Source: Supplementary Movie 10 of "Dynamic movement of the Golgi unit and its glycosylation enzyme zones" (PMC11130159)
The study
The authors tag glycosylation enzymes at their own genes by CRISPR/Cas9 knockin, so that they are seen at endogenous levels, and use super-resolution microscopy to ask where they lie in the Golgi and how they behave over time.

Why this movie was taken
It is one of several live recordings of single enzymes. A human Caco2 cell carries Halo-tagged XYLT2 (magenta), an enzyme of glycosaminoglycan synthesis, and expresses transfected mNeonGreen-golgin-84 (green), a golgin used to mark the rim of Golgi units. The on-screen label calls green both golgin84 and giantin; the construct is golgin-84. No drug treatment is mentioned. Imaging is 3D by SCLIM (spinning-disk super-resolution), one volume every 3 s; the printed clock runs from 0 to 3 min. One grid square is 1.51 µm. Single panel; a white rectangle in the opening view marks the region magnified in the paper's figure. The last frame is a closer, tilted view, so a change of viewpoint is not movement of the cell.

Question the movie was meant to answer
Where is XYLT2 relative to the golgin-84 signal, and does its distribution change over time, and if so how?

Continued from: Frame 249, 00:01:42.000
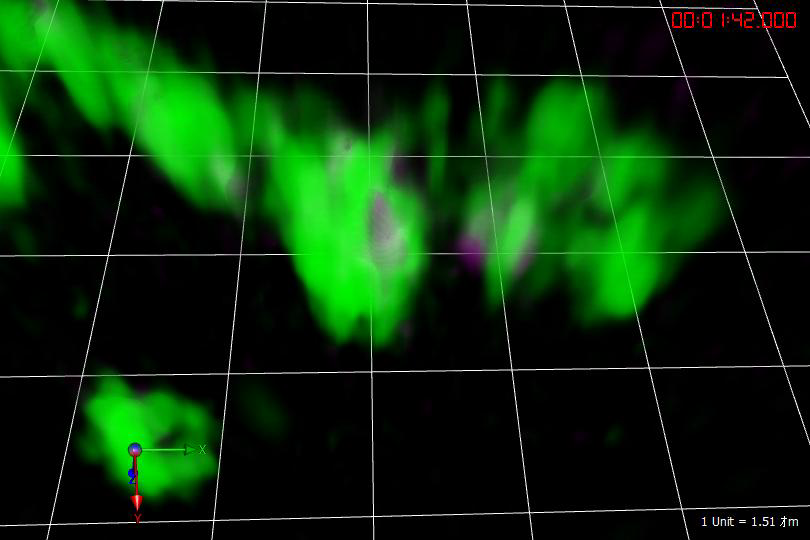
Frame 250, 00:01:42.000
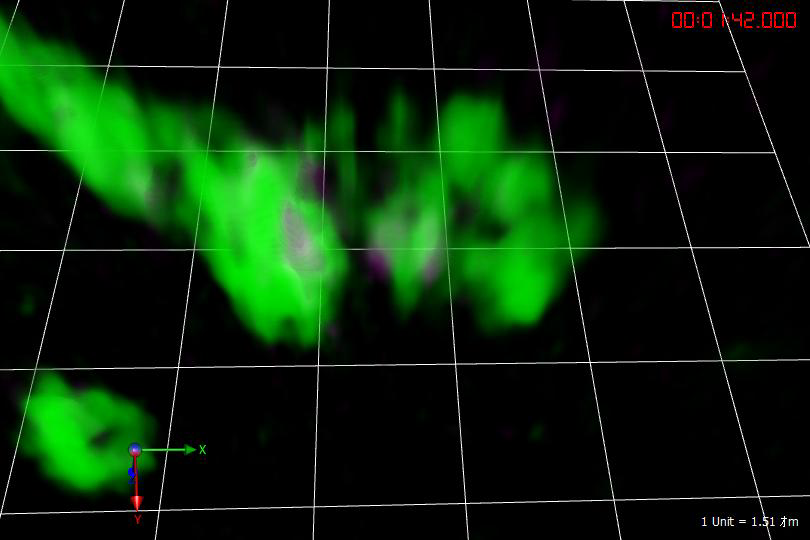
The Golgi is still held at 1:42, so the units' apparent drift and slant come from the turning view. The large unit's XYLT2 pocket stays enclosed: it now appears as a tilted oval with golgin-84 all around it, grading into a mixed zone at its lower end. Enclosure that survives the turn is hard to explain by chance overlap from one angle, so the enzyme probably occupies the unit's interior, although axial blur still limits how sharply pocket and rim can be separated. The fainter XYLT2 patch now stands clear of the wall, confirming that it lies outside this pocket.

In the next unit, XYLT2 still flanks a golgin-84 streak, now as two more equal patches, so that arrangement is not simply a single-angle effect. The merged body shows a clearer dark opening within its golgin-84 ring. Almost no XYLT2 fills it, so a golgin-84 rim need not enclose detectable enzyme.

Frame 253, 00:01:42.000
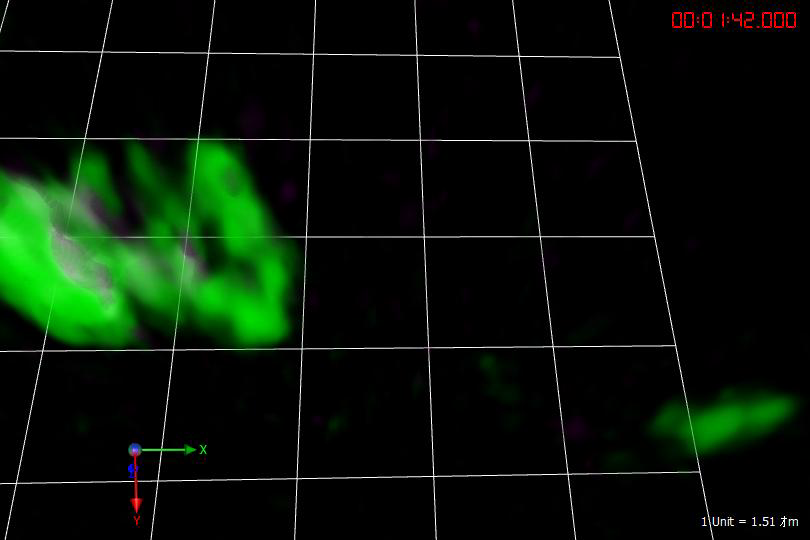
The Golgi is still held at 1:42, so the units' slide and slant come from the turning view. The large unit's XYLT2 pocket now looks lopsided: a thick golgin-84 wall backs one side, while the side facing the next unit has only a thin, pale, mixed border. The earlier description of golgin-84 all around the pocket was therefore too firm. XYLT2 probably lies against the unit's flank, partly enclosed, although the rendering breaks there leave its edge uncertain.

In the next unit, the two XYLT2 patches blend into a pale zone mixed with golgin-84, leaving one thin XYLT2 strip toward the far unit, so their separation depends on the angle. The far unit shows golgin-84 as a loop around a dark opening with little XYLT2, much like the merged body, now out of view. A separate golgin-84 element, roughly 4 µm beyond the loop, also lacks visible enzyme, so golgin-84-rich, XYLT2-poor membrane is not unusual here.

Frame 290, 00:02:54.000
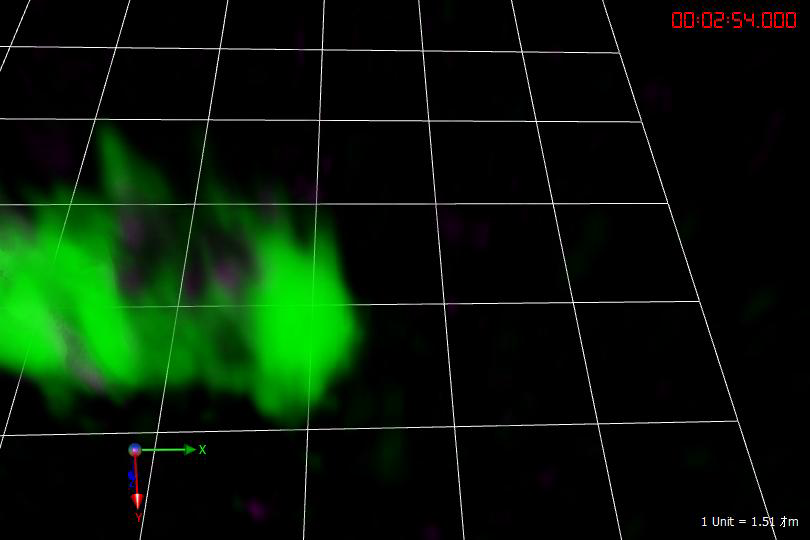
XYLT2 moves in and out of the far unit's central opening, while a separate golgin-84-rich element travels in and docks. The opening is nearly empty at 1:42 and already holds enzyme patches at 1:45. The signal then peaks and fades repeatedly: a branched patch at 1:57, a streak between the golgin-84 walls at 2:15–2:18 and an arch at 2:36, with weaker states between. At 2:09 much of it lies instead in the cleft toward the large neighbour, and at 2:51 again near that side, leaving the opening empty; only faint patches remain at 2:54. Enzyme probably passes back and forth between the opening and the adjoining membrane, although unit rotation could contribute. The earlier label of this loop as XYLT2-poor described only a momentary state.

The golgin-84 element, partly out of view before about 2:15, covers roughly 2.7 µm between 2:18 and 2:36, mostly after 2:27, reaching about 0.4 µm/s. Smaller golgin-84 fragments lie between it and the unit from 2:18 to 2:33, touching the unit at 2:30, and could be a connecting tubule. The speed and path fit motor transport or a retracting link. It pauses about 0.2 µm from the unit at 2:36, joins it at 2:39–2:42, still bulges from it at 2:48, and by 2:51 is part of a thicker outer wall, though fusion is unproven. XYLT2 appeared before the element arrived, and the element carried no visible enzyme, so it was probably not the source.

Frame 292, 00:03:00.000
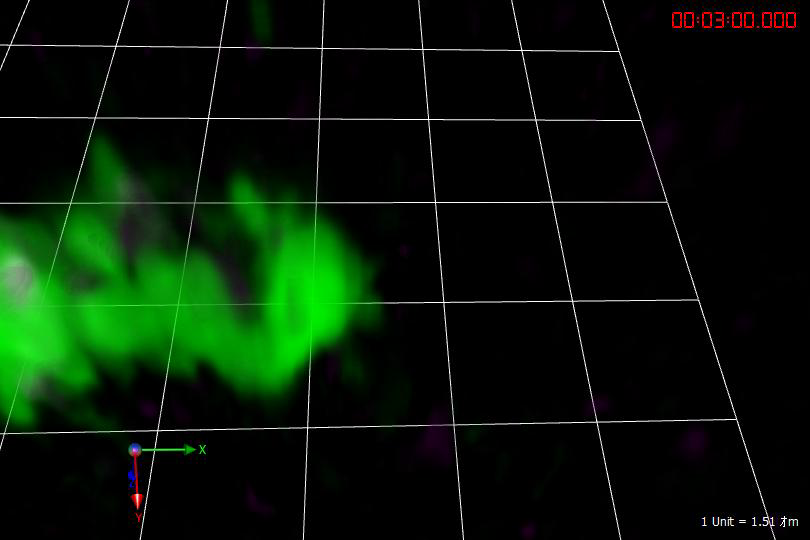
The far Golgi unit goes on reshaping after the element's apparent docking. Golgin-84 surrounds much of the opening at 2:57, with a separate knob on its upper side. By 3:00 it forms a deep cup open on that side, and the knob has thinned to a short finger. The thick outer wall now shows a faint slit, perhaps two closely apposed layers, so the newly joined element may be stacked against the wall rather than fully fused.

XYLT2 gathers into two small patches inside the opening at 2:57, then dims to a weak streak within the cup and a paler, mixed zone toward the large neighbour. The dispersal noted at 2:54 was therefore not final, though these signals are only modestly above background specks. Lateral flow within membrane or rotation of the unit could explain such changes in 3 s.

Across the recording, XYLT2 often lies inside or beside golgin-84-rich edges with partial mixing, and its distribution keeps changing within seconds.

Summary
The Golgi here is a branched ribbon plus separate units, in which XYLT2, expressed from its own gene, occupies changing zones inside or beside golgin-84-rich edges. From other work, XYLT2 starts glycosaminoglycan chains and golgin-84, on cisternal rims, captures intra-Golgi vesicles (PMC5267433). From 0 to 33 s, XYLT2 shifted among neck, body and tip of one stretch, often along slender bridges. In the large unit, a dense XYLT2 band lay between golgin-84 walls at 21 s, had nearly vanished at 24 s, and an enclosed state recurred at 1:18 and 1:42. The units moved too: a small golgin-84-rich unit left one arm, was midway across the gap at 18 s, joined the other arm at 21 s and was free at 24 s. It touched a lower body at 27–30 s, let go at 33–36 s, rejoined at 39 s and formed one notched ring with it by 1:42. In the far unit, XYLT2 came and went from 1:45 to 2:54, while another golgin-84 element approached and docked at 2:39–2:42. Lateral flow, carriers and unit rotation could all contribute. Total XYLT2 in the last view falls by more than half between 1:42 and 3:00, so late dimming may partly reflect bleaching.

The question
Partly answered. XYLT2 often lies inside or beside golgin-84-rich edges with partial mixing, as in the isolated ring at 0 s and the large unit at 21 s and 1:42. Some XYLT2 flanks golgin-84 or projects past it, and golgin-84 hides some enzyme in the overlays, so a strict centre-and-rim layout is not shown. The distribution clearly changes within seconds: patches become bands between 0 and 3 s, enzyme weight shifts from neck to body between 9 and 33 s, and the large unit's band nearly disappears between 21 and 24 s. How it moves is unresolved, because 3 s steps, axial blur and unit rotation hide individual paths.

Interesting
First, the small unit's changing contacts (15–39 s) and apparent merger with the lower body (by 1:42) suggest that Golgi units attach and detach repeatedly before joining. Contact and separation are fairly certain; fusion is moderately likely. A companion recording of golgin-84 tagged at its own gene also shows units detaching and attaching, so overexpression is unlikely to be the only cause. Photoactivating a membrane or luminal marker in one unit would test whether its contents mix with the other's.

Second, the small unit showed almost no XYLT2 while it moved between partners, yet after it joined the lower body XYLT2 appeared there at 1:12–1:15 and 1:24–1:30, partly in the half the small unit had formed, before fading by 1:33. Joining may open a path for enzyme, but carriers or rotation could also explain it. I am confident of the low and then raised signal, not of its cause. Adding cis, medial and trans markers, and bleaching XYLT2 in one half of a joined pair, would help.

Third, the far golgin-84 element covered about 2.7 µm between 2:18 and 2:36, reaching about 0.4 µm/s, with golgin-84 fragments ahead of it. Motor transport or a retracting tubule could do this; identifying it as one object is moderately secure. Faster imaging with labelled microtubules, then nocodazole or dynein inhibition, could separate these.

